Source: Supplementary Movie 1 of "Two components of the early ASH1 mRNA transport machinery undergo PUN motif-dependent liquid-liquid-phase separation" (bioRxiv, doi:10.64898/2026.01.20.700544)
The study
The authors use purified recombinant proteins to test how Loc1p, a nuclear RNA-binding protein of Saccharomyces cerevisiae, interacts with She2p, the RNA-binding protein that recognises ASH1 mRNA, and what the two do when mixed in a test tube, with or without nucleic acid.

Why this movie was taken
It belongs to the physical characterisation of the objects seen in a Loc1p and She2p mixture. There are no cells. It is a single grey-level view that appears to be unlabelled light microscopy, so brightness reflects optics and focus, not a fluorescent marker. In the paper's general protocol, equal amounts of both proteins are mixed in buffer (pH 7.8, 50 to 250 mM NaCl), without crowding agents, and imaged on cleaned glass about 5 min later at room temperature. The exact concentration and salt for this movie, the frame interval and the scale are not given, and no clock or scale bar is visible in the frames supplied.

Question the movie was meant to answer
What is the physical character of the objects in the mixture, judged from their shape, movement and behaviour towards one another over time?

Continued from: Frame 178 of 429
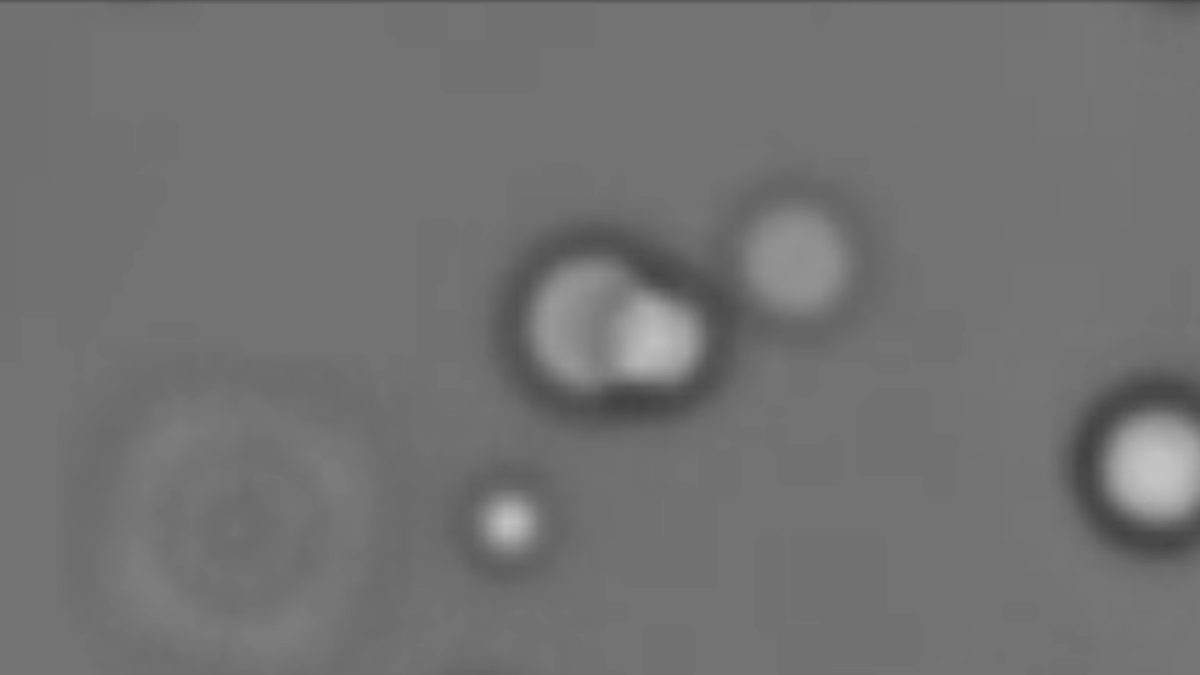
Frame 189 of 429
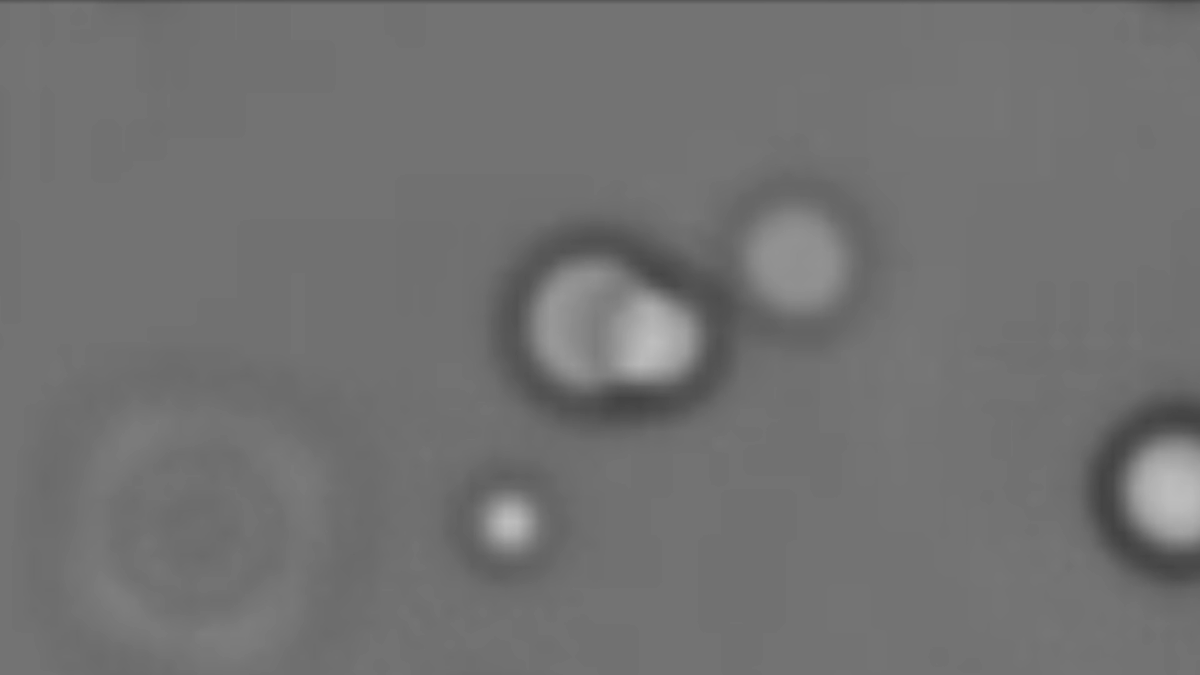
The joined condensates keep drawing together at the pace of the previous interval; the change looks small only because few frames have passed. The pair shortens by nearly 2 percent, with the large body's far edge in place, while the crescent and the shallow notches persist. Interfacial tension is therefore probably still pulling against a very viscous or partly elastic protein network, although the interiors are not shown to have joined.

The free condensates meanwhile keep diffusing. The one at the field's side edge moves outward and along that edge in uneven steps, while the far out-of-focus body travels the opposite way, then comes slightly back. Their divergent paths point to Brownian motion rather than a common flow. The smallest body, the large one and the former upper partner do not move, which again suggests attachment to the glass and rules out stage drift as the cause of these displacements.

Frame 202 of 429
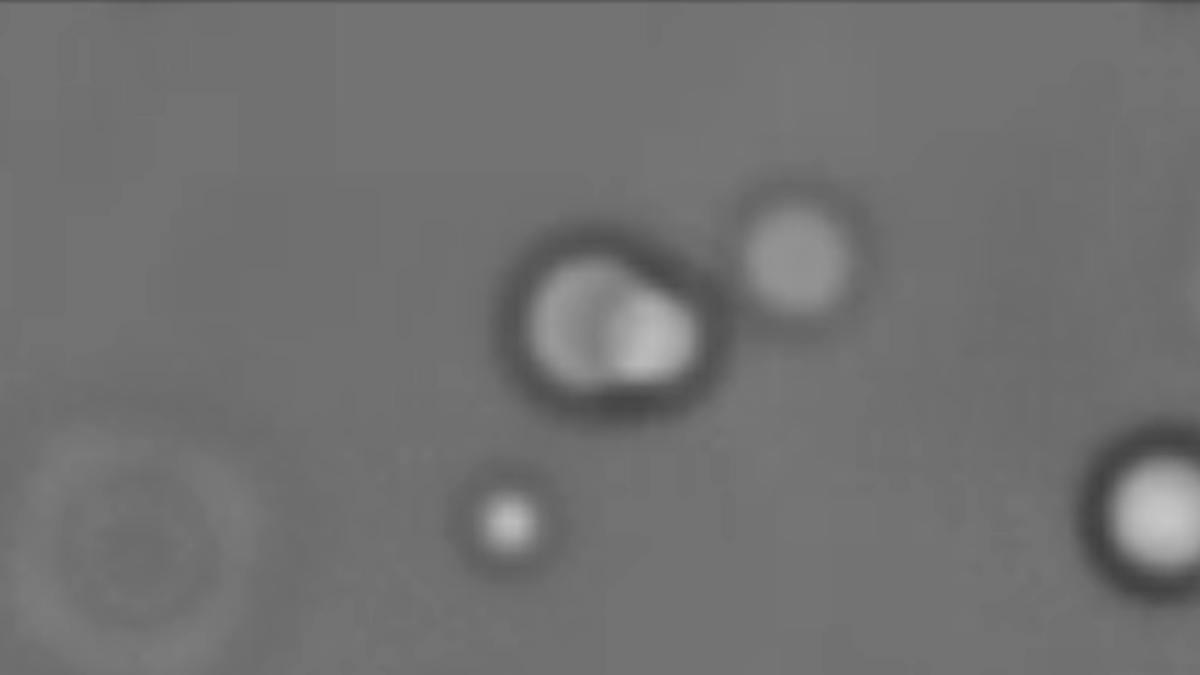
The joined condensates remain two-lobed but continue to shorten slowly, by a further 1 percent or so, so coalescence has not stalled. The bright member's outer end draws in, the crescent between the lobes lightens a little, and the flank facing the former upper partner becomes straighter. A stalled, gel-like contact would not keep shortening, whereas a bridge widening between very viscous drops should.

The free condensates cover far more distance. The edge condensate and the far out-of-focus body both move slightly one way, then both turn back and toward the field's lower edge, the out-of-focus one much farther. This parallel turn weakens my frame 189 argument against common flow: a weak current probably adds to Brownian motion, though two bodies could agree by chance. The glass-held bodies do not follow, so the stage is not drifting. A faint brightening at the side edge may be another condensate arriving out of focus.

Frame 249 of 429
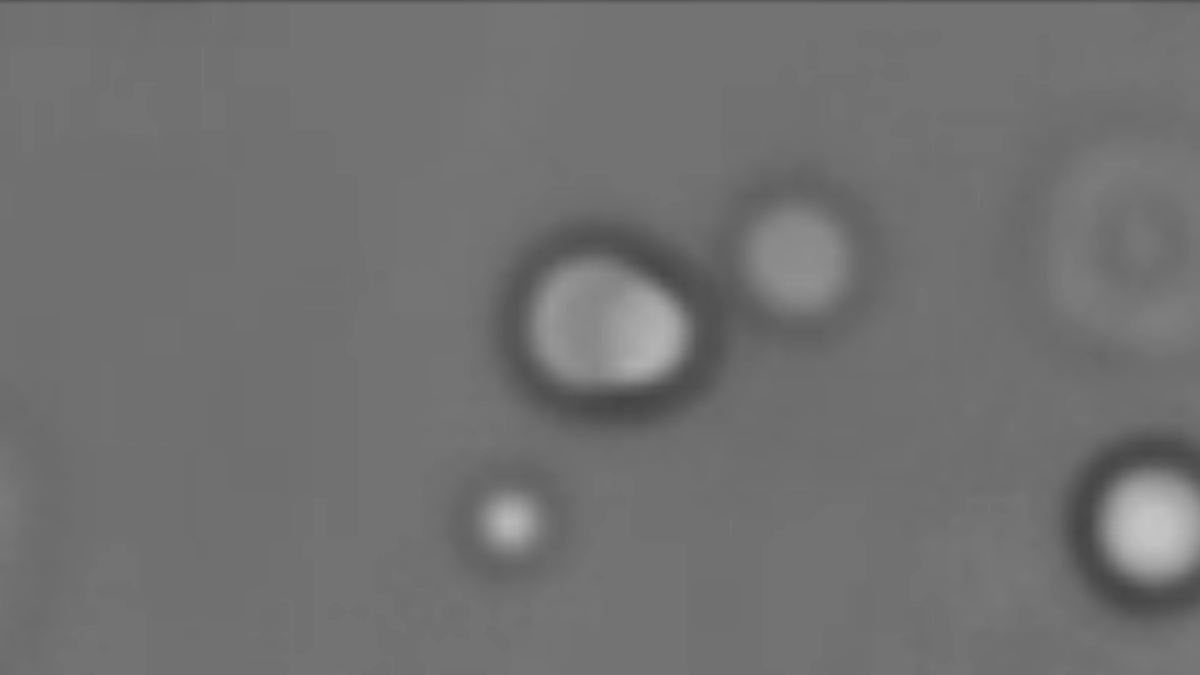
The joined condensates are now clearly coalescing: their two outlines are becoming one, as expected when interfacial tension slowly pulls a viscous protein fluid toward a smaller surface. The notch facing the former upper partner fills to an almost straight edge, the opposite notch nearly disappears, and the bright member's outer end draws in while the large body's far edge stays put, shortening the pair by about 6 percent. The inner crescent fades and the brightness step softens, which fits interiors joining. Two merely overlapping spheres should keep notches where their outlines cross, so settling on a shoulder explains this poorly. The pair is still egg-shaped, so relaxation is slow and partial gelation remains possible. The picture is nearly frozen for much of frames 234 to 249, probably held images, so that pause is not a halt in the fusion.

The far out-of-focus condensate leaves as another enters opposite, confirming the arrival suspected at frame 202. Both travel the same net way, supporting weak drift, while the edge condensate still reverses by Brownian motion.

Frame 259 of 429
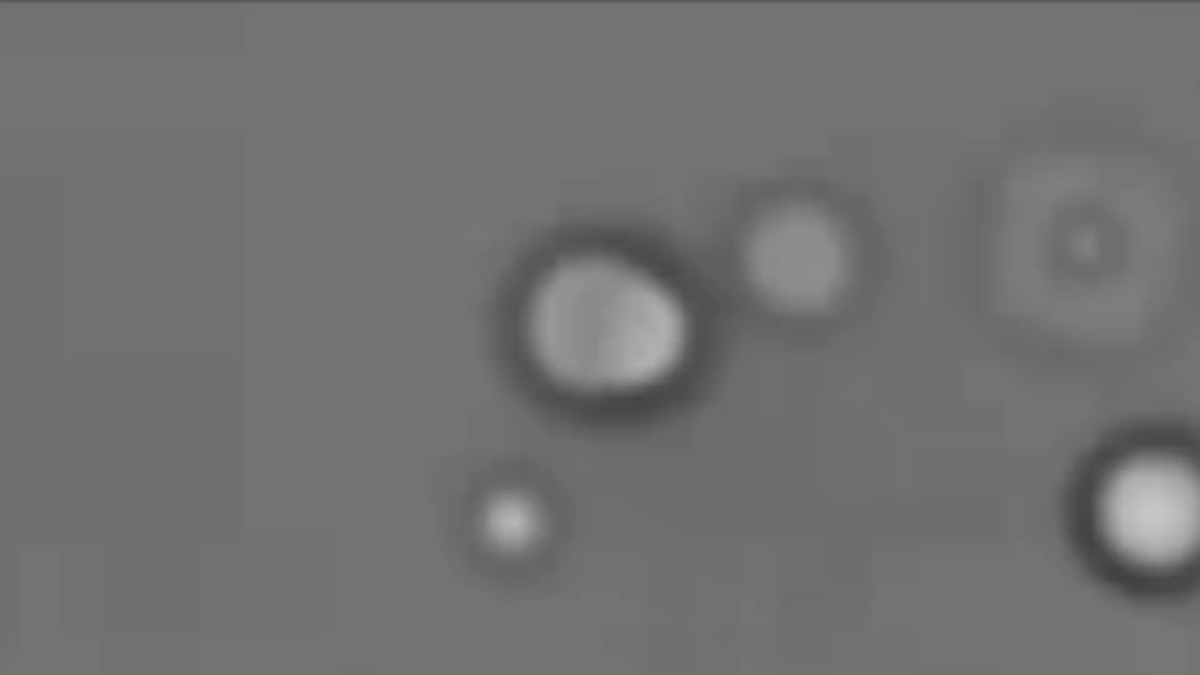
The merging pair is still relaxing toward a sphere. Its narrow end draws in and the blunt end stays put, so its length falls from about 1.4 to 1.34 times its width, as expected if interfacial tension is shortening a very viscous body. The recording goes blank between these views (frames 254 to 258), so an unknown time has probably passed and the change gives no rate. A faint internal boundary and a slight dent on the side facing the smallest body remain, so the interiors are not shown to be fully mixed, and partial gelation could still be slowing the process.

The free condensates have also moved across the gap. The defocused one that had just entered lies further inward and its rings are tighter around a clearer centre, probably because it also changed height. The faint one at the opposite edge has left in that same direction, which supports weak drift. The bright edge condensate instead has shifted along its edge, toward the defocused one's level, so Brownian motion, or slower flow at its height, must also matter. The smallest body and the former upper partner stay fixed.

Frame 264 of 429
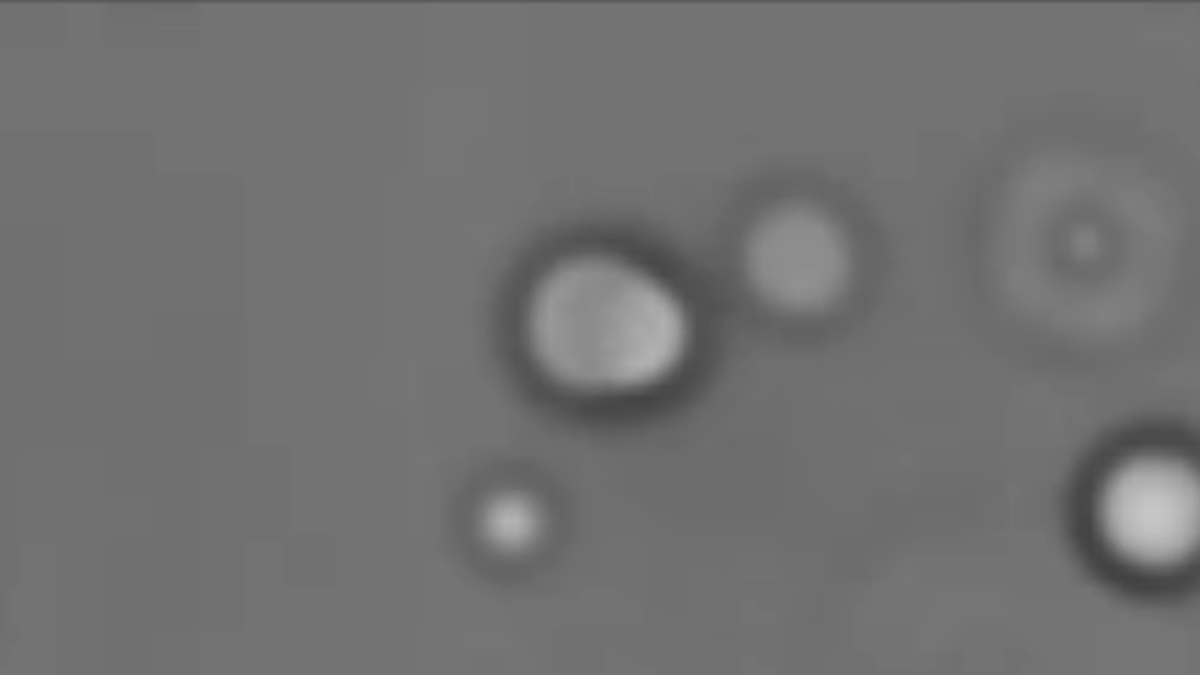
The mixture did not visibly change over this very short interval. The merging pair keeps its egg shape and length, and the former upper partner and the smallest body stay fixed. The grey step inside the pair looks slightly softer, as blending interiors would produce, but the outline does not shorten with it. The change is small enough to come from image compression, so I do not count it as further mixing.

The defocused condensate and the bright one at the field's edge, which moved clearly in earlier intervals, also hold almost still. Brownian motion should displace free bodies, so probably little real time passed, although brief capture near a surface cannot be excluded. The pair's stillness is therefore no evidence that coalescence has stalled or that the protein network has gelled. Slow relaxation of a viscous fluid remains the favoured reading, with partial gelation still possible.

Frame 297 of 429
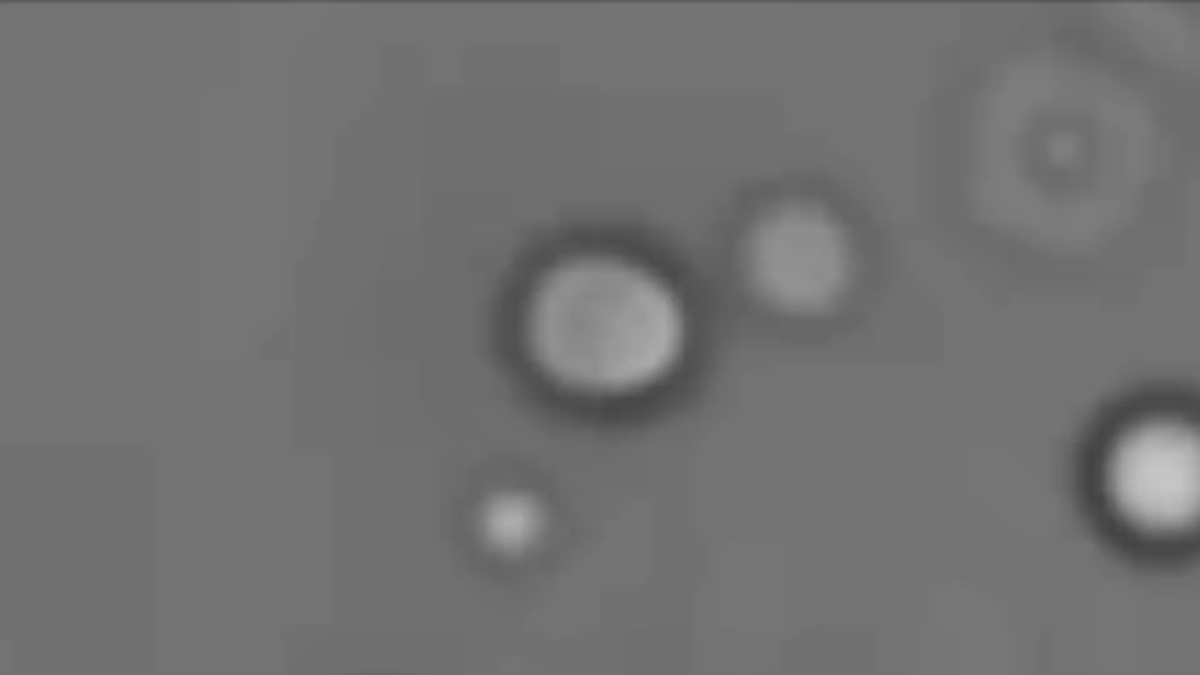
The paired condensates are coalescing, and their outline now approaches a single sphere, as expected when interfacial tension drives a viscous protein fluid to reduce its surface. The straight flank facing the former upper partner bulges outward and the narrow end broadens and draws in, while the blunt end stays roughly in place, so the length falls from about 1.33 to 1.24 times the width. Material has therefore probably flowed toward the flanks, which a stalled contact or two overlapping rigid spheres would not readily produce. The grey step inside also softens, consistent with joining interiors, although a faint difference remains. This favours a slowly relaxing liquid over a set gel, without excluding some elasticity.

The image is held unchanged until frame 294, goes blank for two frames, and resumes at frame 297 with the pair's shape and both free condensates changed. The stillness was therefore a held picture rather than surface capture, and the whole change happened in a gap of unknown length, so it gives no rate. The free bodies have moved mostly the same way, by unequal amounts, fitting diffusion plus weak drift; the glass-held bodies stay fixed.

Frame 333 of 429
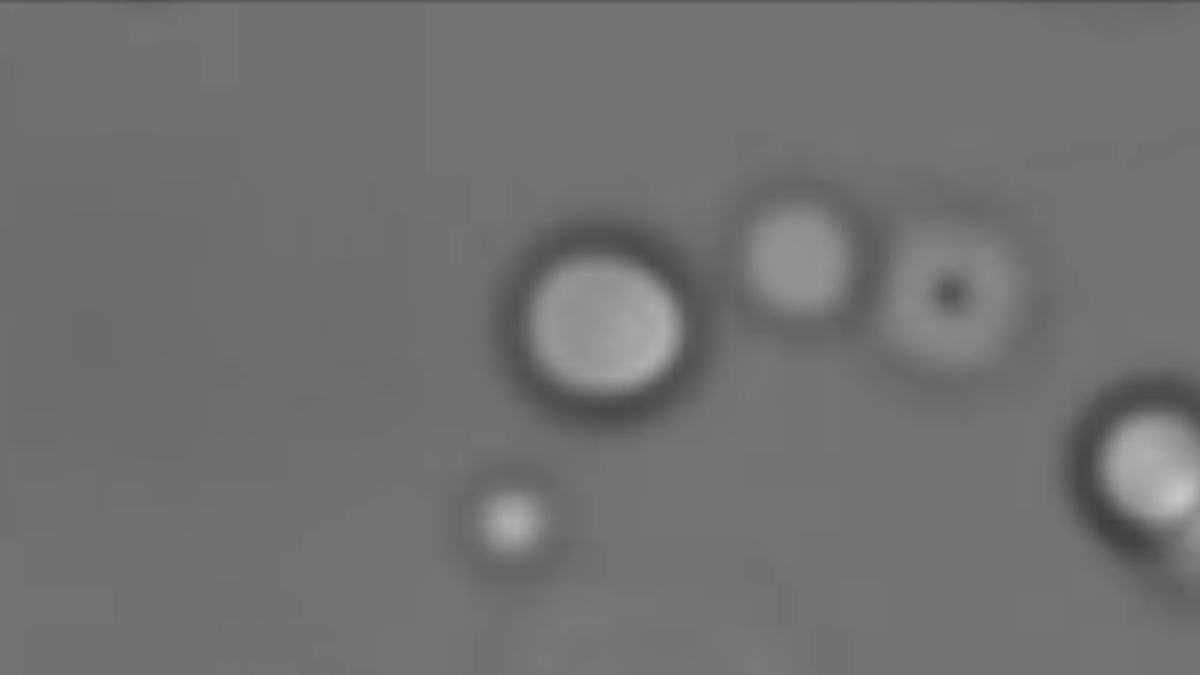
The merging pair is still relaxing toward a sphere, now mainly by filling out sideways. Its width grows by about 5 percent while its length hardly changes, and the grey difference inside fades further, so material is probably still flowing into the flanks. Interfacial tension has less excess surface to remove as the shape rounds, so slower change is expected from a viscous liquid, although residual elasticity would also slow it.

Two new encounters are starting. The defocused condensate travels toward the former upper partner as its rings shrink, so it is probably nearing the focal height, perhaps by settling. It then lingers beside that partner without a neck, and the rings widen slightly again, so the two probably still lie at different heights.

The bright condensate at the field's edge stops wandering by about frame 306, so it has probably been caught by the glass as well. Another condensate then arrives against it, opening its dark rim and adding a bright spot at their border. The lodged pair showed a similar point when it first met, so this could be early contact or only optical superposition. The smallest body and former upper partner stay fixed.

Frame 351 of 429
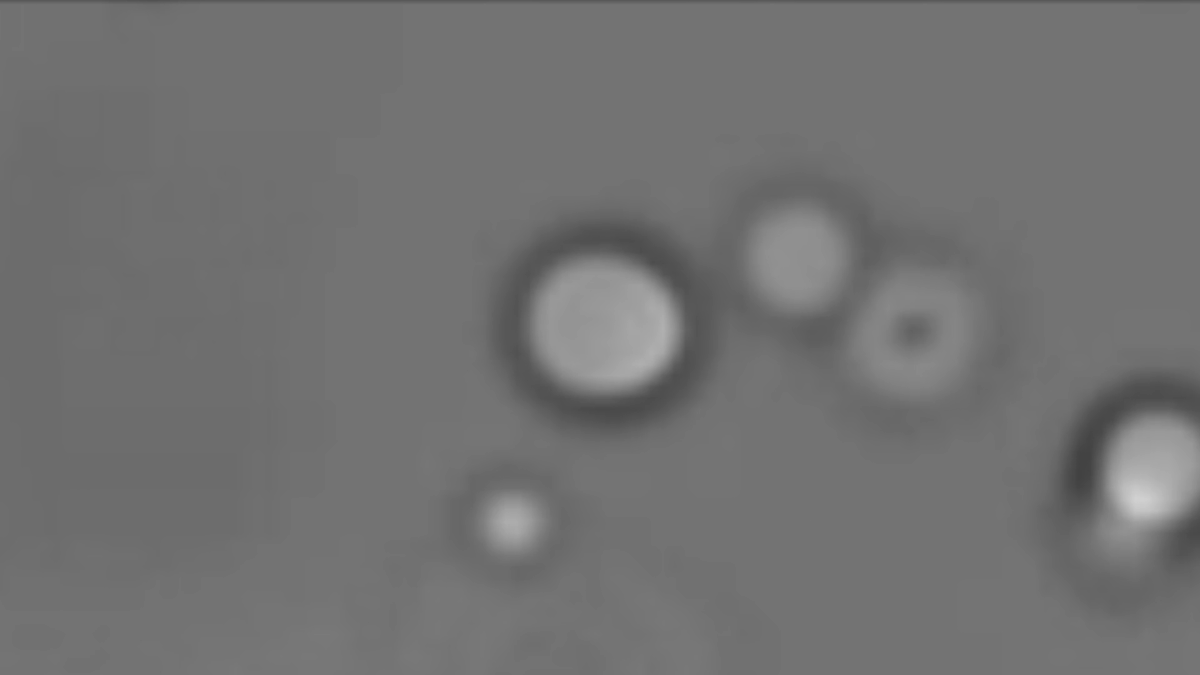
The condensates keep meeting by diffusion, and the new edge encounter has not become fusion. The newcomer sweeps around the edge condensate's lower side, moves further under it by about frame 342, then partly backs out. The bright spot and the gap in the dark rim travel with it, while the edge condensate hardly moves. A liquid bridge should resist such free sliding and widen, so overlap at different heights, with one body focusing light through the other, is the likelier cause. Weak, slippery contact remains possible; the lodged pair also slid before it stuck.

The defocused condensate first jitters beside the former upper partner, then rounds its lower side. That partner neither deforms nor follows, which argues against a bridge there. A very defocused body is drifting along the field's lower edge.

The coalescing pair keeps filling out: its length falls from about 1.18 to 1.14 times its width, almost wholly because the width grows. Its last relaxation is therefore slow but not stalled, as expected of a viscous liquid nearing its resting shape, and some elasticity or pinning to the glass could add to the slowness.

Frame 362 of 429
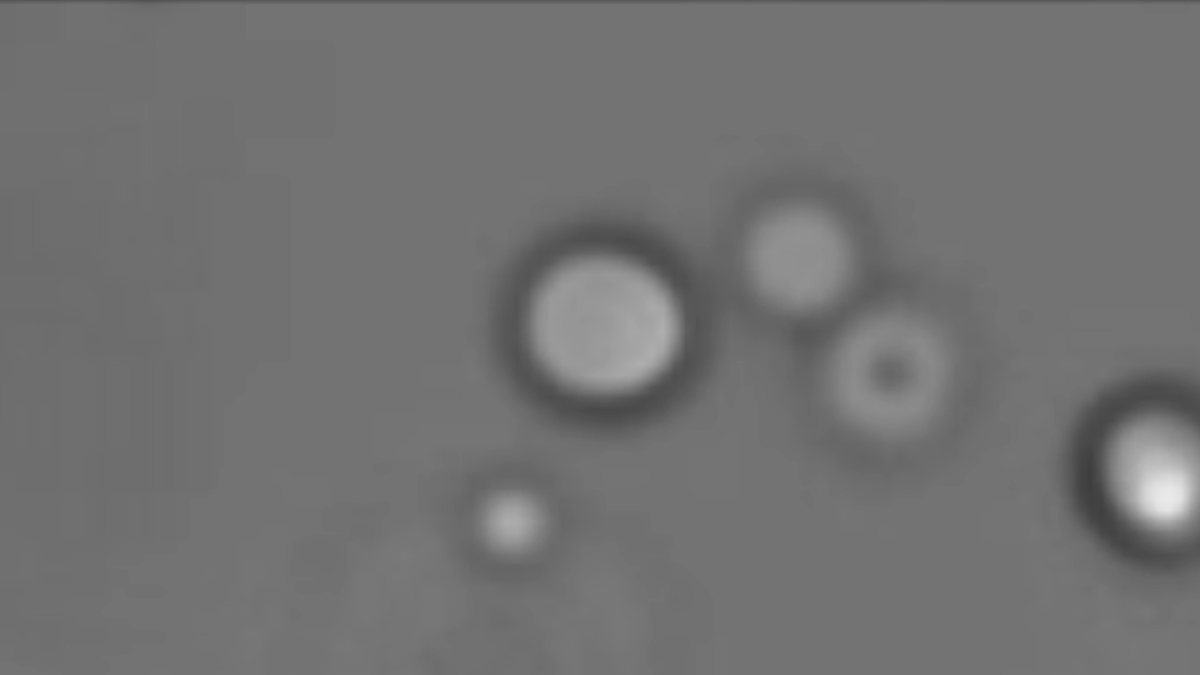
The newcomer at the field's edge has slipped under or over the edge condensate, still without clear fusion. It first slides partly out around frame 353, then moves inward until, by frame 360, the edge condensate's dark rim closes around both. The bright spot intensifies and keeps travelling inside that outline, toward the far lower side. A merging liquid drop should leave a larger body and lose any separate internal feature as it blends. Here the visible outline does not grow, so one condensate focusing light through the other explains the moving spot better. Rapid engulfment cannot be excluded, because the field cuts off part of the body.

The defocused condensate moves away along the lower side of the former upper partner, mostly in one step near frame 358. That partner neither stretches nor follows, so they were probably never bridged.

The coalescing pair keeps its slightly egg-shaped outline, so its final rounding remains too slow to detect here. Residual elasticity or pinning to the glass both still fit.

